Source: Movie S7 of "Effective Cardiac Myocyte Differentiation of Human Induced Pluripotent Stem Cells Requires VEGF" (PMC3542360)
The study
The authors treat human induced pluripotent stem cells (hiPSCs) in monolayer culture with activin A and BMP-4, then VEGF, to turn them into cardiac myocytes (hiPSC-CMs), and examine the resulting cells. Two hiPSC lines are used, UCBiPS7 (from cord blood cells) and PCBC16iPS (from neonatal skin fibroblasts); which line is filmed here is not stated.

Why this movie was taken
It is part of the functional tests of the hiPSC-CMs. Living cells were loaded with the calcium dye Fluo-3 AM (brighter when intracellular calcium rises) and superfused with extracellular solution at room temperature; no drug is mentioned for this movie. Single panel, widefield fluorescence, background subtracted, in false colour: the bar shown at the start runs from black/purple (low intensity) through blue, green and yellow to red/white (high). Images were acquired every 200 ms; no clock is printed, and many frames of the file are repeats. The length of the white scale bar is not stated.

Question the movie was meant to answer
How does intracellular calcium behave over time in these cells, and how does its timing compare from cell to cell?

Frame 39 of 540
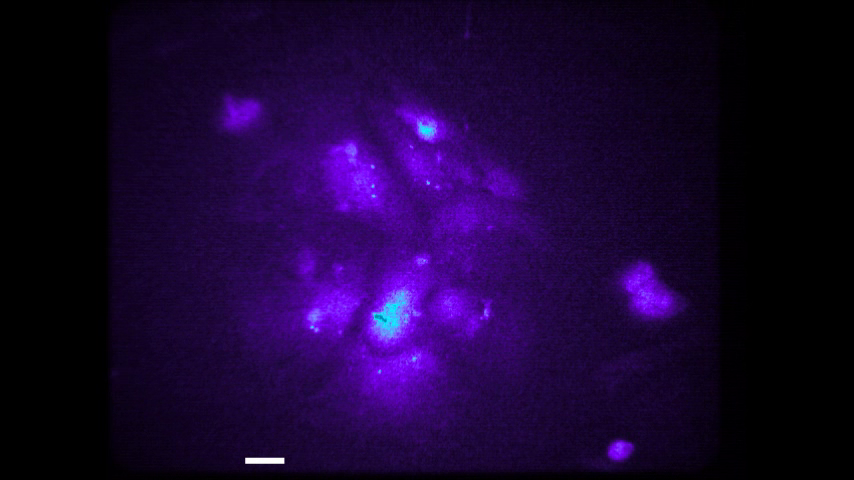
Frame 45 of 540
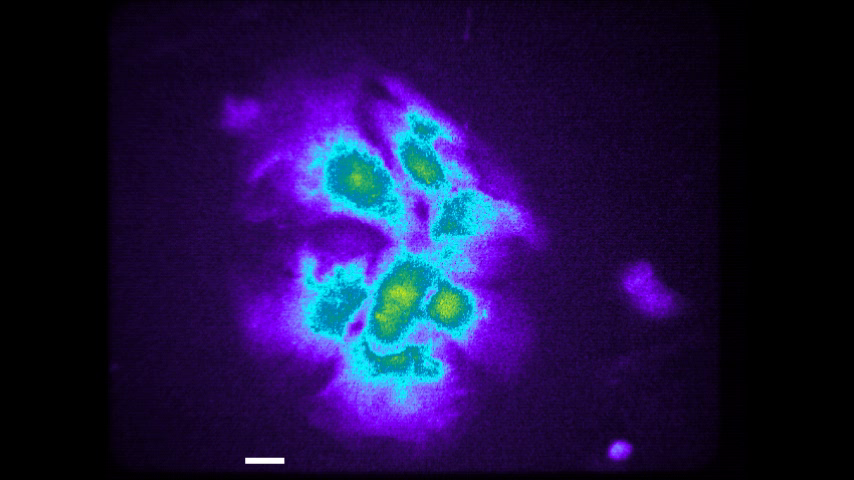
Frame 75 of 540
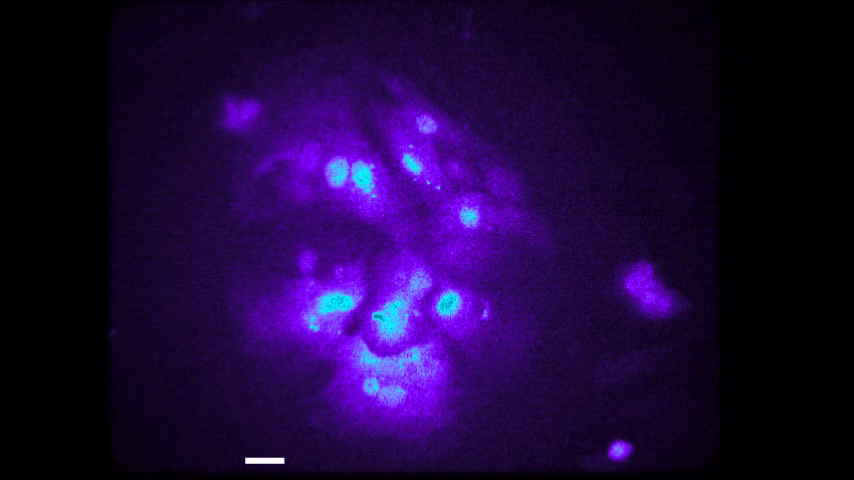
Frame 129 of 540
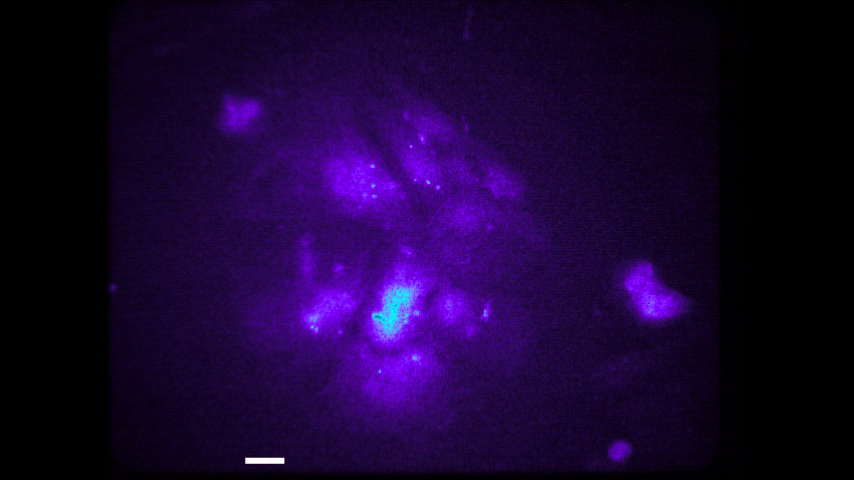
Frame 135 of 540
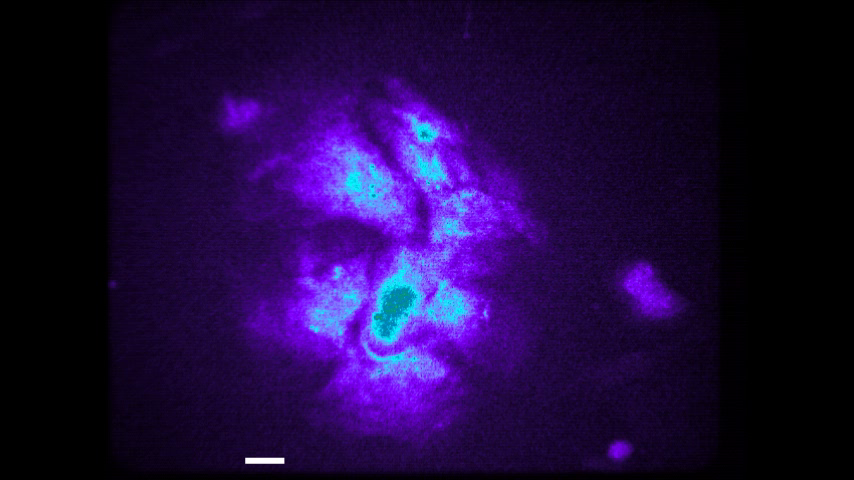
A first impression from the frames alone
One cell's local calcium flare tends to precede the shared beats. Seen: this cell's signal extends toward its upper end before beats at frames 31, 123-129, 230, 322-327, 435 and 521-531, while neighbours mostly stay low. Before the first beat it subsides by frame 39. The longest interval, before the fifth beat, also has a late flare close to the upstroke. Known: sodium-calcium exchange during diastolic release can depolarise a cell and help pace it (the calcium clock). Inference: this cell could help time the group. Equally, its store may only refill on the beat schedule. The 200 ms sampling and flares that do not immediately trigger a beat leave both open.

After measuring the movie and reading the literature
Many cells flare before beats, not one
In a small group of stem-cell-derived heart cells, one bright cell flares locally in calcium late before 5 of 6 shared beats, but at least three other places do so as often, so nothing seen here singles that cell out as the one timing the group.

What cannot be tested here comes first. Whether a flare pushes the cells towards the next beat needs voltage, faster imaging, or block of release or exchange. None exists in this paper, whose other movies are captioned as contraction movies (one opened).

What is seen: a cluster of heart cells beats about every 3.3 s. Once repeated frames are removed and the colours turned back into intensity, the upper end of one bright cell flares in 6 of 6 intervals, and within 0.6 s of the upstroke in 5 of 6. The signal is far above noise. Two statements of the first reader fail. Frame 230 is the foot of the shared upstroke, and the true flare of that interval ended over a second earlier. And neighbours are not quiet.

The same detection finds 139 local releases. Eight of nine coarse regions have them in at least four of six intervals. Late releases, within 0.6 s of the beat, occur in the upper-left region before 6 of 6 beats, and in the top cell, a middle spot and the bright cell before 5 of 6 each. These regions are boxes rather than segmented cells. The places are fixed: 93% of events recur at the same spot in another interval, against 58% for random placement weighted by brightness. Added test flares were found almost always from 1.2 s after a beat, but less often sooner.

The pacemaker reading gains little. The bright spot's late timing has p=0.085 before correcting for 12 sites; its onset against interval length has rho 0.70 with only five intervals (p=0.19). When the upstroke is caught part-way, in beats 2 and 4, the spot is in the middle of the cluster's range. At beats 3, 5 and 6 it ranks high, which counts for the reading; but at beat 3 the upper-left cell is ahead, and at 5 and 6 the flare itself is being measured. Electrical spread across a small cluster is too fast for 200 ms images (established knowledge), so pacing is not excluded.

Two wider ideas also came out weak. A joint effect of all releases on interval length vanished with equal time windows, and separate recovery delays for each site were not supported (p=0.34). Store recovery as the cause is inference.

The source paper mentions only synchronised oscillation and plots no calcium. Fixed-site release in these cells is published, and out-of-step local release before beats is described for sinoatrial tissue. What remains is one more example, in one cluster, of a known kind.

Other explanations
1. The bright cell paces the cluster through sodium-calcium exchange (about 5%). For: late flare in 5 of 6; rho 0.70; at beat 3 the site is at the 95th percentile of upstroke fraction. Against: three other regions are late in 5 or 6 of 6; p=0.085 uncorrected; no lead in beats 2 and 4; at beat 3 the upper-left ROI is further ahead (0.19 against 0.13); at beats 5 and 6 the high values are the flare itself, and at beat 6 the top cell is higher (0.31 against 0.16).
2. Releases in the whole cluster together help depolarise it (about 12%). For: release is plentiful in the last second before all 6 beats. Against: mean release time against interval gives rho 0.5-0.7 (n=5) but -0.2 to -0.7 with equal windows. No voltage record.
3. Artefact of display, compression or motion (about 3%). Against: repeats removed, colour inverted, flares last 1-3 distinct images and recur at fixed places.
4. Foot of the shared upstroke (about 2% in general). True for frame 230; false for images 4, 19-21, 32, 53-54, 72 and 86, when the rest is near baseline.

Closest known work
Nearest opened: PMC3567046 (passages), calcium sparks in hiPSC-CMs, stochastic, recurring at the same site. Same: fixed-site spontaneous release in these cells. Differs: confocal sparks within cells; no timing across a synchronised cluster.
PMC9780451 (passages): review/model stating that in sinoatrial tissue (Bychkov 2020, 2022) calcium signals are heterogeneous and that local releases in some cells precede transients in adjacent cells. Same: out-of-step local release among coupled cells before a shared beat. Differs: sinoatrial tissue, cells that generate only local releases; here all the cells also beat.
PMC3695077 (passages): single rabbit sinoatrial cells; mean local-release period predicts cycle length. Here that relation was tested and not supported.
PMC3883750 (passages): mouse ES-derived cardiomyocytes; late diastolic calcium rise, spatially homogeneous.
PMC13466060 (passages): its introduction says local releases couple the two clocks in hiPSC-CMs.
Not readable: PMC9665107 and PMC2151640.
Left as new: only a count of such events across one beating hiPSC-CM cluster.

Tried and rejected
Bright cell leads the upstroke: no consistent lead. Unique late timing: other regions score 5-6 of 6. Flare onset predicts interval: p=0.19, n=5. Cluster-mean release time predicts interval: lost or reversed with equal windows. Ramp of release into the beat: none clear. Each site has its own delay (my earlier reading): p=0.34, dropped. Separate cell at right: oscillates every 1.0 s on average, 17 peaks; phase at 5 beats scattered from 0.40 to 0.86 (R=0.53, n=5), so independence is likely but not proven.

